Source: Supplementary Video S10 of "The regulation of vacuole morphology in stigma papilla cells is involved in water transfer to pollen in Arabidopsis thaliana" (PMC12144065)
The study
Papilla cells are the elongated cells on the stigma surface that receive pollen and supply it with water. The authors film their vacuoles live, with and without pollen, after drug treatments and in a mutant, and separately measure pollen hydration.

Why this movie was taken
It is one of a wortmannin dose series (1, 10, 33, 100 and 500 µM, plus mock). Wortmannin inhibits phosphatidylinositol 3-kinase. This is an unpollinated Arabidopsis thaliana (Col-0) papilla cell treated with 100 µM, then air dried for at least 30 min before imaging. Green is GFP targeted to the tonoplast, the vacuole membrane (35Spro-TTS::GFP), so vacuole interiors look dark. Single panel, confocal; the paper's figures show the medial optical slice with the cell tip at the top, and the movie is probably the same. One frame every 10 s, clock 0 to 590 s. Scale bar 10 µm.

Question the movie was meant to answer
How do the vacuoles look and behave over about 10 min at this wortmannin dose?

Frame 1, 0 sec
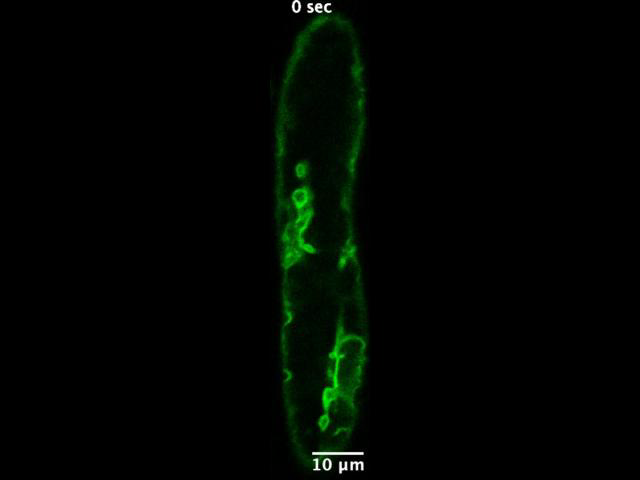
A stigma papilla is an elongated cell that receives pollen and supplies it with water, and its vacuole is the largest internal water store. The tonoplast separates vacuolar sap from a thin layer of cytoplasm. In plant cells generally, actin-driven streaming, membrane fusion and membrane fission keep reshaping it into strands, sheets and bulbs. PI3-kinase makes PI3P, a lipid that helps control endosomal traffic and vacuole fusion. In Arabidopsis seedlings, 33 µM wortmannin makes the fragmented vacuoles of the zig-1 mutant fuse and raises the number of transvacuolar strands even in the parental line (PMC5181587); most wild-type root cells keep a single vacuole with or without it (PMC9445043). Above about 1 µM it can also hit PI4-kinases (PMC4891338). The movie tests what vacuole shape and motion remain at 100 µM, without pollen.

At the start, this cell is dominated by a large vacuole: TTS::GFP lines most of the periphery, and the dark lumen runs almost from tip to base, apparently continuous in this slice. The tonoplast is still elaborate. Rings about 2–4 µm across and a folded, tubular cluster project into the lumen midway along the cell, and a bounded compartment lies against one flank near the base. The rings could be bulbs, small vacuoles or cross-sectioned tubes. The basal compartment could be a separate vacuole or a cytoplasmic pocket, perhaps holding the nucleus. Without a pre-treatment frame, none of this can yet be credited to the drug.

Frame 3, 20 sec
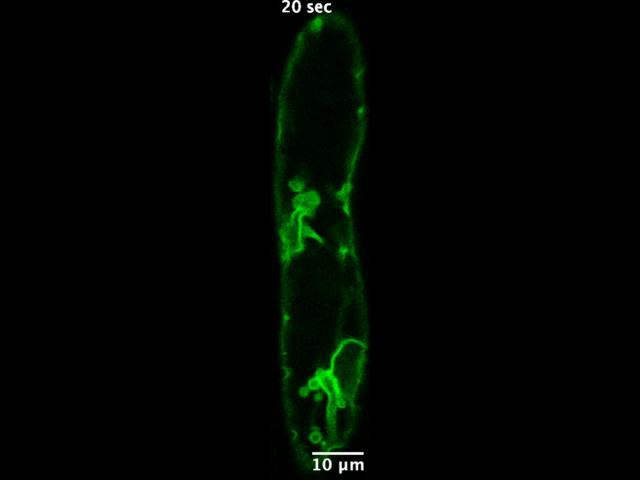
The tonoplast is still being actively remodelled at this dose, while the main vacuole keeps its size and stays open from tip to base. Within 20 s the mid-cell cluster turns from rings and folds into a broader, sheet-like patch with paired membranes. One of its tubules reaches about 3 µm farther across the lumen by 10 s, then appears as a shorter, wedge-shaped spike. Near the base, the straight membrane flanking the bounded compartment bends and gives way to a branched cluster, with several small round bulbs and a broad band running toward the base.

Actomyosin pulling and streaming in the cytoplasm enclosed by these folds probably drive the changes, so 100 µM wortmannin has not frozen tonoplast motion. The bulbs could be newly formed, or have moved into the optical slice; no fusion or fission can be identified. The basal compartment's arched upper boundary persists, so it is more stable than the folds beside it, though its contents remain uncertain.

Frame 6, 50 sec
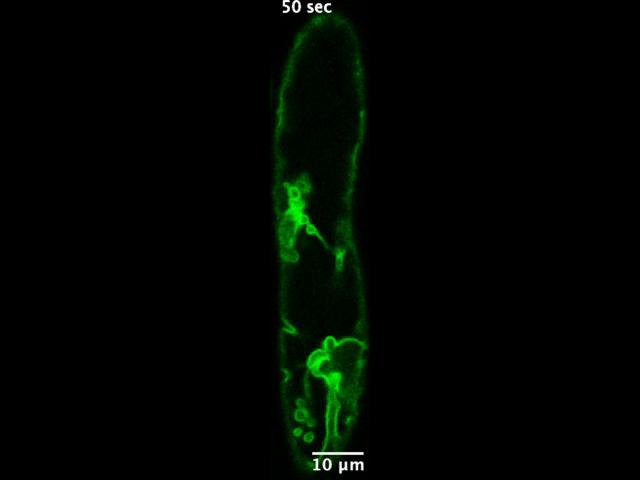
The tonoplast keeps remodelling quickly, now on a larger scale. Midway along the cell, the spike from the cluster becomes a hook, then a thin strand about 9 µm long that by 50 s appears to reach a membrane patch on the opposite flank, with small rings along it. This looks like a transvacuolar strand, a cytoplasmic thread sleeved in tonoplast and probably drawn out along actin, though part of it may have moved into the slice.

Near the base, the compartment's boundary pushes out a lobe, widening the compartment from about 7 to 11–12 µm by 40 s, then curls into a thick fold beside a new small ring. Faint signal fills the compartment, unlike the dark main lumen, which favours a cytoplasmic pocket over a separate vacuole. At 40 s one bulb hangs from the pocket by a tubule, so at least some "round bulbs" are probably tethered, not free vacuoles. The open upper vacuole hardly changes, so remodelling is concentrated around these two membrane-rich sites.

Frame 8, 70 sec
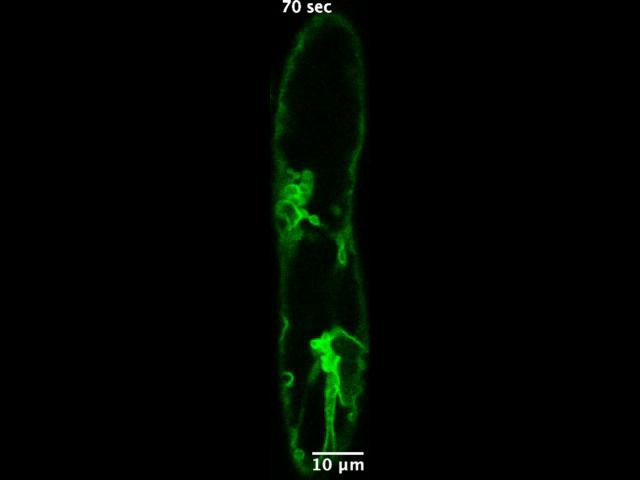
The tonoplast goes on reshaping within tens of seconds, and its protrusions prove short-lived. The mid-cell strand is a taut bridge at 60 s, joined to a ring near the opposite flank. By 70 s only a bulb-tipped stub and a faint thread remain. It may have thinned, partly retracted or tilted out of the slice, so a break is unproven. The cluster it came from now shows larger, clearer loops.

Near the base, the pocket's thick fold opens into a thin, crumpled border by 60 s, then gathers into a dense, knobby knot. The pocket narrows from about 11 to 6 µm, and its lower edge becomes distinct. It still holds faint signal, consistent with cytoplasm, perhaps around a nucleus. The paired membranes running to the base persist, probably as a longer-lived cytoplasmic strand.

The group of basal bulbs bunches toward the flank, and only one is obvious by 70 s, beside a thin oblique strand. Streaming could have carried the others out of the slice; fusion with the main vacuole is possible but not seen.

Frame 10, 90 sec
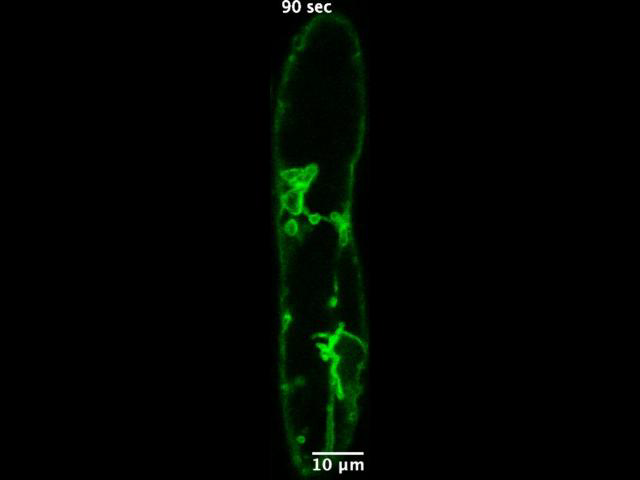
The tonoplast strands are proving more persistent than they looked. The mid-cell bridge is interrupted at 80 s, with a bulb on the cluster side and a small ring near the opposite flank, yet by 90 s a thin thread joins both sides again through a bead about 2 µm wide. The earlier reading of short-lived protrusions was too strong: this strand probably wandered out of the slice and back, though breaking and regrowth remain possible. A second beaded thread appears between the opposite-flank patch and the basal pocket, perhaps another streaming track.

The cluster's many small rings give way to fewer, larger, straighter-sided compartments. Fusion could do this, but so could tension or rotation through the slice.

At the basal pocket, the knot opens into a ring about 3 µm across at 80 s, then becomes branched fingers. Its arched upper boundary persists, while its lower edge is lost and the oblique strand disappears. The main lumen stays open throughout.

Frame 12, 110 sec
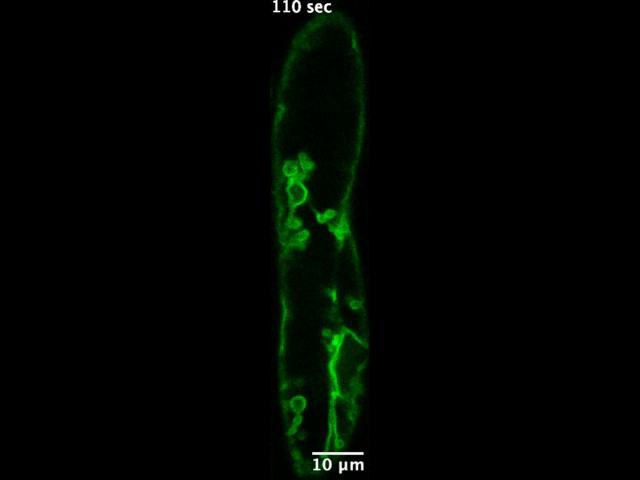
The tonoplast folds relax from stretched to rounded shapes, which suggests that the pull on them varies from moment to moment. The mid-cell cluster's straight-sided compartments become a chain of bulbs around a ring about 3.5 µm wide, with two further bulbs below it, one joined by a faint thread by 110 s. This weakens fusion as the reason for the larger compartments at 90 s; changing tension or rotation through the slice fits better.

The bridge bead stretches into a spindle at 100 s, then a pair of bulbs lies nearer the opposite flank, still trailing a thin thread toward the large ring. Streaming probably carries membrane along this strand, though the bulbs may not be the same bead.

At the basal pocket, the fingers draw in and the arched boundary straightens. The strand to the base becomes more continuous, its two membranes diverging below. Across the lumen, a ring about 3 µm wide with attached bulbs appears within 10 s, more likely carried into the slice than newly formed.

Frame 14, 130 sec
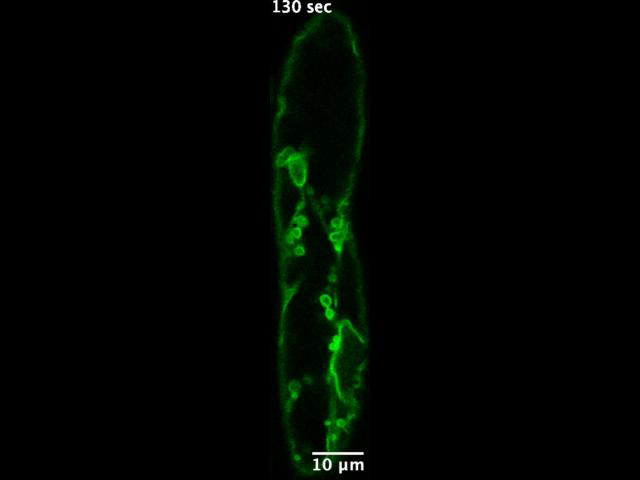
The tonoplast strands now look like one connected route, with bulbs strung along it. At 120 s the mid-cell bridge is a thick, spindle-beaded strand reaching the opposite flank; by 130 s only a faint thread and two dim beads remain, probably because it tilted out of the slice. From that flank, a beaded thread continues toward the basal pocket, where a pair of rings about 2 µm wide sits just above the arch by 130 s. Streaming probably moves bulbs along it, but 10 s sampling cannot track individuals.

The cluster's large ring lengthens into a teardrop, with a thread from its lower tip running through the bulbs below, consistent with pulling on connected membrane.

Short spikes on the pocket's border at 120 s are gone 10 s later, while its arch persists. The strand to the base fades and breaks into bulbs in this slice, so I overstated its stability. The basal ring vanishes by 120 s, most simply by leaving the slice, and a wedge-shaped fold rises from the flank opposite the pocket.

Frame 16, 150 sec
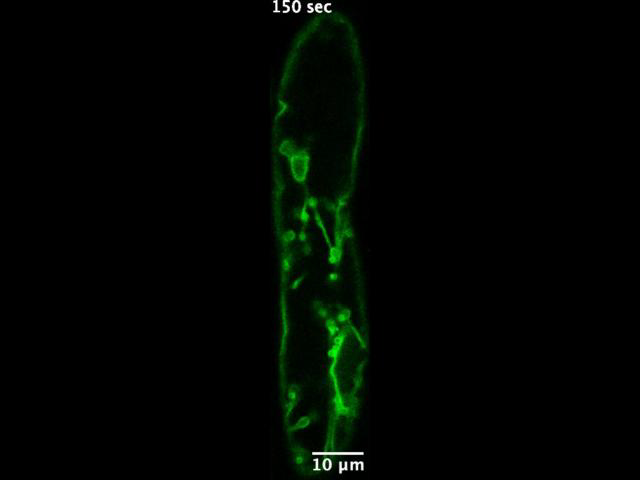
Bulbs and tubules look like alternate forms of the same membrane. Below the mid-cell cluster, the group of bulbs at 130 s gives way to a straight tubule about 6–7 µm long with a ring at its lower end, then to beads on a thin thread at 150 s. Changing tension could convert one form to the other, though structures crossing the slice could also contribute.

The bridge returns, supporting my view that it had tilted out of the slice. It meets a triangular membrane web at the opposite flank at 140 s, where a small gap opens. By 150 s the web is a V, with the taut strand ending at its lower tip. A sheet probably parted into strands as its anchorage shifted toward the base.

At the basal pocket, bulbs gather where the arch's apex was, so that boundary is less durable than I suggested. The paired strand to the base reappears. Across from it, the wedge thins away, while a stalked bulb appears near the base. The upper lumen stays open, with only one small flank fold sharpening.

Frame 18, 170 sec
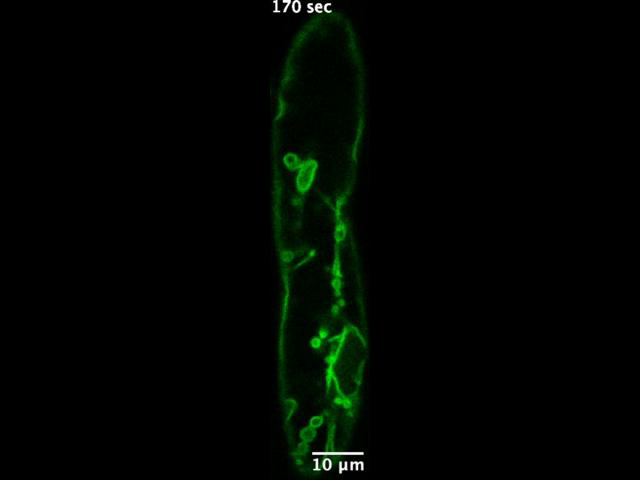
The tonoplast strands rearrange by sliding along one another. At 150 s the bridge from the mid-cell cluster met the lower tip of the opposite-flank V; its junction then moves toward the cell tip by about 5 µm in each 10 s step, while the strand below becomes single and beaded. This looks like two strands zippering together, perhaps along shared actin, and it reverses the shift toward the base I described. By 170 s the combined strand nearly reaches the basal pocket, supporting a connected route, while the bridge fades to a short thread.

The pocket regains a peaked upper border, so bulbs had probably obscured its arch rather than replaced it. Two bulbs now sit off its inner border beside a short spur; whether they are free or tethered out of the slice is unclear. Near the base, a chain of touching bulbs replaces the stalked one.

The cluster resolves into one small ring beside a large bulb, which changes from a broad-topped flask at 150 s to a tilted oval at 170 s. Its bounded lumen lasts, but its outline yields within tens of seconds, as membrane under changing pull would.

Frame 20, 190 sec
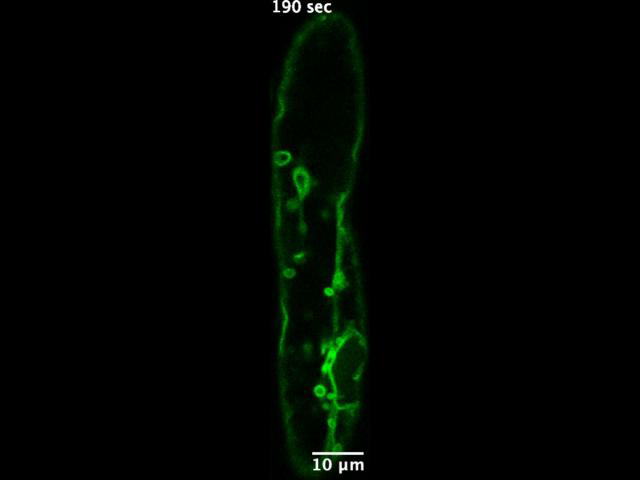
The tonoplast route along the opposite flank is drawing into a smoother, straighter strand. Its beads thin out in the upper part, and bulbs collect lower down by 180 s. By 190 s a thin thread continues past them to the basal pocket's arch, stronger evidence that strand and pocket are connected. Streaming toward the base or rising tension could do this. The mid-cell bridge is no longer visible, so its merging with this strand remains unproven.

The mid-cell cluster loosens: its smaller ring moves to the flank, leaving a gap of about 2 µm from the large bulb, with no tether visible in this slice. The large bulb is still oval at 180 s, then tapers into a thread ending in a small bulb by 190 s; pulling probably reshapes it.

The pocket stays bounded while its border folds and opens small loops. The basal bulb chain is gone by 180 s, and a separate ring appears beside the pocket by 190 s; passage through the slice explains both without fusion or fission.

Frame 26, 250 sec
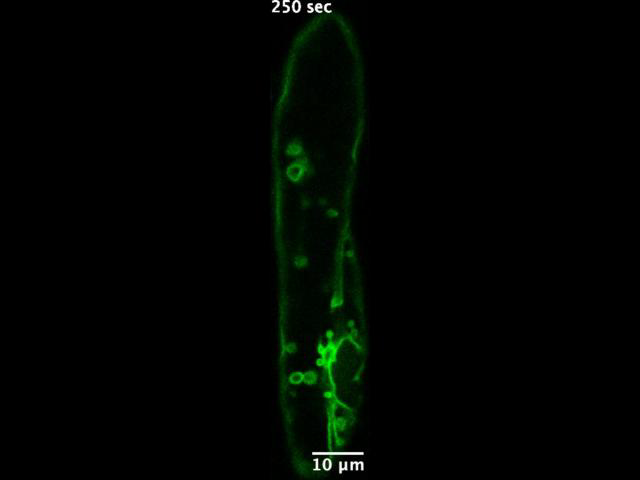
The tonoplast bulbs are settling into contact without visibly merging. The mid-cell ring returns from the flank to the large bulb by 220 s, so the loosening I described was temporary, and the two stay side by side through 250 s. The large bulb rounds up as its trailing thread shortens and fades, consistent with released tension. Near the base, two rings about 2–3 µm wide also lie together from 220 s, one often out of focus, and keep separate outlines. Contact alone therefore does not lead to quick fusion here, though tethers outside the slice could still connect them.

The opposite-flank strand runs as one thick, continuous line into the bulbs on the pocket's shoulder at 200 s, the clearest sign yet that strand and pocket are joined. It then thins above the pocket, broadens into a narrow loop by 240 s, closed at its lower end, and narrows to a bulb-tipped strand. A membrane fold probably opened and collapsed; its link to the pocket fades by 250 s, perhaps by tilting away.

The pocket's border smooths and encloses it clearly from 200 s, while bulbs keep rearranging on its lumen-facing shoulder. Membrane seems to gather there, probably where cytoplasmic strands meet.

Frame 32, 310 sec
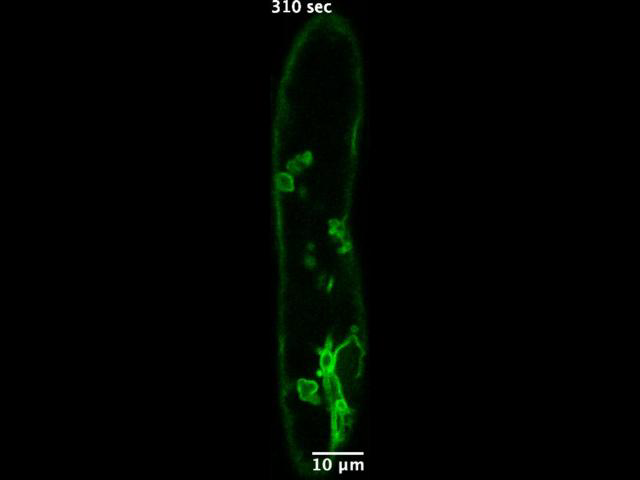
The tonoplast bulbs remain largely distinct despite repeated contact, while membrane along the basal pocket stacks into a thicker bundle. From 280 s, its lumen-facing border gains parallel strands that form a layered band toward the base by 300 s, and its lower oblique edge is lost. Strands are probably gathering along shared actin. A shoulder ring stretches into a spindle by 310 s, consistent with pull along this bundle; the arch endures.

The mid-cell pair pivots by 260 s and is joined by another bulb around 280 s. The ring that had been the smaller one now lies against the flank, appears the larger, and slides about 5 µm toward the base from 280 to 300 s, while its former partner shrinks and dims, probably leaving focus. Their outlines stay separable.

Near the base, bright bulbs swap neighbours until, between 300 and 310 s, a notched compartment about 4–5 µm across replaces two small rings. This is the best fusion candidate so far, but it looks too large for those two alone, and its interior carries far more signal than the sap around it. A folded, cytoplasm-holding compartment entering the slice fits at least as well, although out-of-focus membrane could add to that signal.

The opposite-flank strand shortens and fragments by 290 s; bulbs cluster higher on that flank by 310 s, possibly its recoiled membrane.

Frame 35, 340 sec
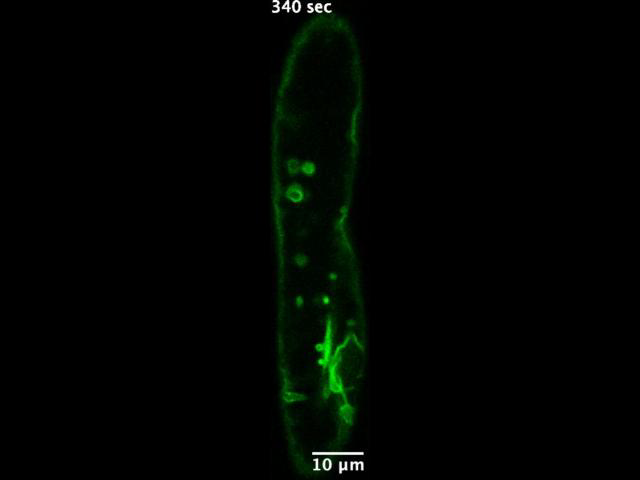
The tonoplast is drawing membrane out of the lumen and back against the cell edge, which weakens the fusion case near the base. The notched compartment smooths into a lens by 320 s, grows a tail toward the flank by 330 s, and is a wedge about 4 µm long continuous with the flank tonoplast by 340 s. It was probably a fold or tethered extension of the main tonoplast, partly seen in cross-section, and not a vacuole made from two bulbs.

Along the basal pocket, the layered band unzips from its lower end. At 320 s it still runs toward the base; by 330 s it forks, and by 340 s only a thin strand with a bulb remains below a loop. Its shoulder spindle gives way to a straight spike about 9 µm long, perhaps a loop pulled flat or turned edge-on. The arch and two small bulbs beside it persist.

The bulb cluster on the pocket-side flank dwindles to a spur. The mid-cell bulbs separate without merging, and the largest rounds up.

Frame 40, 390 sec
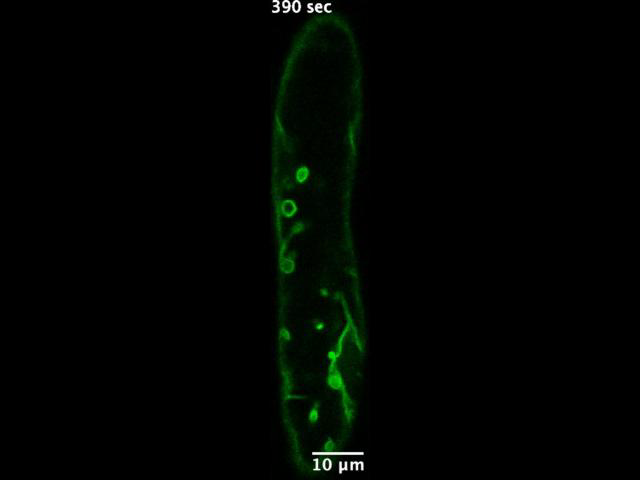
The tonoplast bundle beside the basal pocket regathers, then collapses toward the base, so the unzipping I described was only temporary. By 350 s parallel membranes form a bundle nearly 20 µm long; at 360 s it slants toward the base as a paired-membrane tubule. It shortens to about 12 µm with a ring along it at 370 s, and to about 6 µm, clear of the pocket border, at 380 s. By 390 s a bulb 3–4 µm long lies nearer the base. Probably a folded tubule lost tension, rounded up and was streamed away, though tilting or a hidden tether could explain the apparent detachment.

The pocket border is left as a thin strand with a bulb; its peak shifts a few micrometres toward the tip and sends a faint strand about 6 µm farther by 390 s, while a larger bulb sits on the border.

The flank wedge near the base thins to a fine line about 4 µm long, still rooted at the flank tonoplast at 390 s, as a fold flattening into a sheet seen edge-on would.

At 370 s a thread joins the mid-cell bulbs to one lower on the flank, and by 390 s another shows a stalk. Some bulbs that look isolated are therefore tethered. The main lumen remains open.

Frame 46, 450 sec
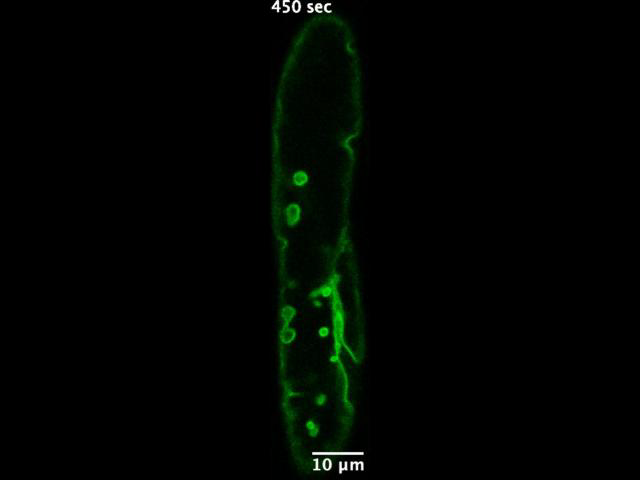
The tonoplast along the basal pocket regathers, now toward the tip. From 400 to 420 s a strand about 8–9 µm long stands on the pocket's peak and ends in a bulb; at 430 s it lies apart from the pocket in this slice. Beads along the pocket border at 430 s become a straight, ring-bearing strand by 440 s and a thick spindle by 450 s, while a thinner strand reaches the flank above. The bundle and flank now enclose a narrow compartment, so the pocket seems to have gained a taller, strand-like roof. Bundling along actin with rising tension would explain this, though tilt into the slice could add to it.

On the other flank, stalked bulbs become a touching pair that slides together toward the base, slowly until 440 s, then about 7 µm in 10 s. That speed suits actomyosin streaming. Several lumen bulbs nearby barely shift, so transport is local, or these bulbs are held elsewhere.

Near the base, bulbs form a joined-looking doublet at 420 s, but three separate ones are visible at 430 s, again arguing against ready fusion. The fine line at the flank mostly stays in place, with a slight gap at its root at times, so some folds far outlast the bulbs moving past them.

A thickened stretch of the upper flank tonoplast sharpens into an inward notch by 430 s, and a smaller notch appears near the tip by 450 s.

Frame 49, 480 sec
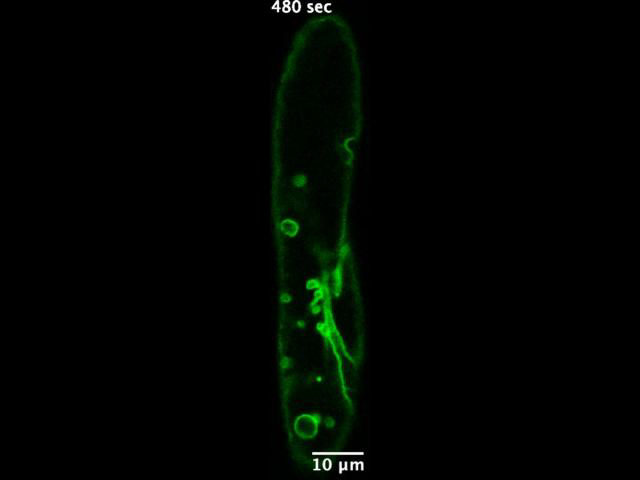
The tonoplast roof over the basal pocket loads with membrane and then comes apart in this slice. The upper link to the flank thickens by 470 s, with a dense knot of rings where it meets the bundle. By 480 s that link is a blunt finger about 2 µm from the bundle, which has splayed into two strands. Released tension or tilt could explain this; a break is unproven. Bulbs beside the knot now form a looped chain against the bundle, suggesting a slackened, folded tubule, and a nearby bulb has drawn in to touch it.

The flank pair was joined by a neck at 450 s, so tethered rather than merely touching. It moves another 5–6 µm toward the base by 460 s; after that only one bulb remains in view, nearly stationary beside the flank through 480 s.

Near the base, a ring about 4.5 µm across appears within 10 s. The few small bulbs there hold too little membrane to make it, so entry into the slice is likelier than fusion. Its interior carries about four times the signal of the sap around it, which suggests enclosed cytoplasm, although out-of-focus membrane could contribute.

The upper notch curls into a hook, while the notch near the tip proved transient.

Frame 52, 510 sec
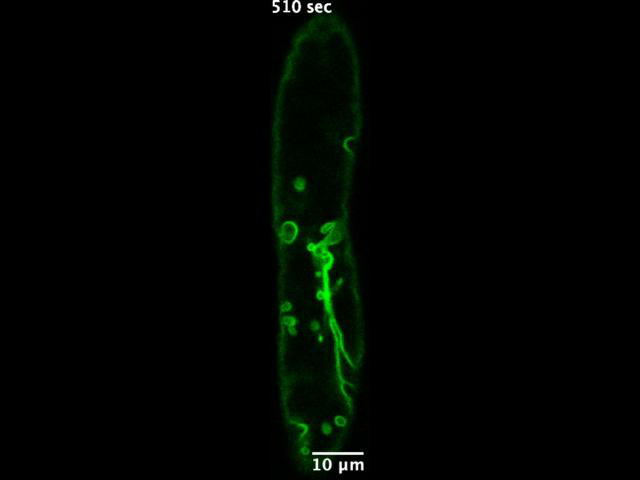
The tonoplast bundle beside the basal pocket is being drawn tipward and anchored again at the flank. It extends about 7 µm toward the tip by 490 s, bends as a paired tubule toward the flank by 500 s, then bunches into loops and a sheet there by 510 s. A bulb on its side travels about 6 µm tipward and a bright speck nearby about 8 µm, so actomyosin streaming probably carries membrane along this side. The bundle's forked lower end barely moves, suggesting firm anchorage. The looped chain gives way to separate-looking bulbs, one of which probably drifts to a flank cluster; vesiculation or hidden tethers could explain this.

Near the base, the 4.5 µm ring bulges, opens toward the flank by 500 s and becomes a wedge continuous with the flank tonoplast. It was therefore probably a cytoplasm-filled fold seen in cross-section, like the earlier notched compartment, further weakening fusion. The upper notch persists.

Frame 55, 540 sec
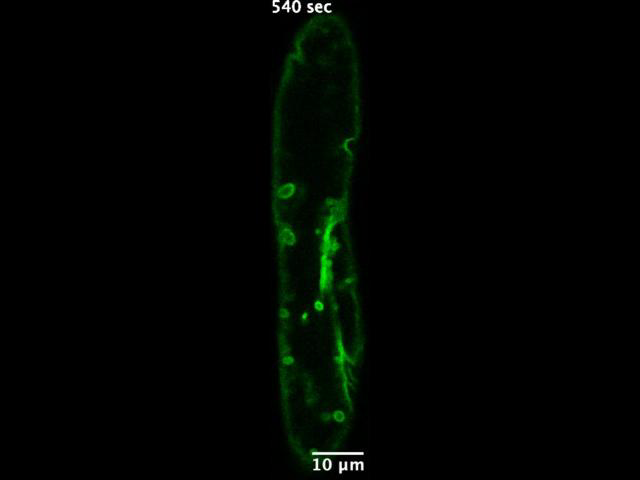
The tonoplast bundle beside the basal pocket gains its last ground toward the tip, then holds at the flank while its basal end also holds, so membrane thins out between them. The flank attachment spreads about 4 µm farther tipward by 520 s and then stays within about 2–3 µm of that level. Its loops pull into a straight strand ending in a triangular web by 530 s. By 540 s the dense upper bundle ends bluntly, its lower end about 4 µm nearer the tip, above a dim stretch leading to the lower strand. Stretching or tilt could explain this; a break is unproven. The forked base, little displaced, supports firm anchorage.

On the opposite flank, bulbs that were touching spread apart and the lowest shifts roughly 6 µm toward the base while the upper one stays put. These opposed movements suggest local streaming tracks rather than drift of the whole cell.

Near the base, the flank fold flattens and disappears, and two bulbs touch without visibly merging. Toward the tip, a notch sharpens by 530 s and is still there at 540 s, so even the quiet upper tonoplast can fold.

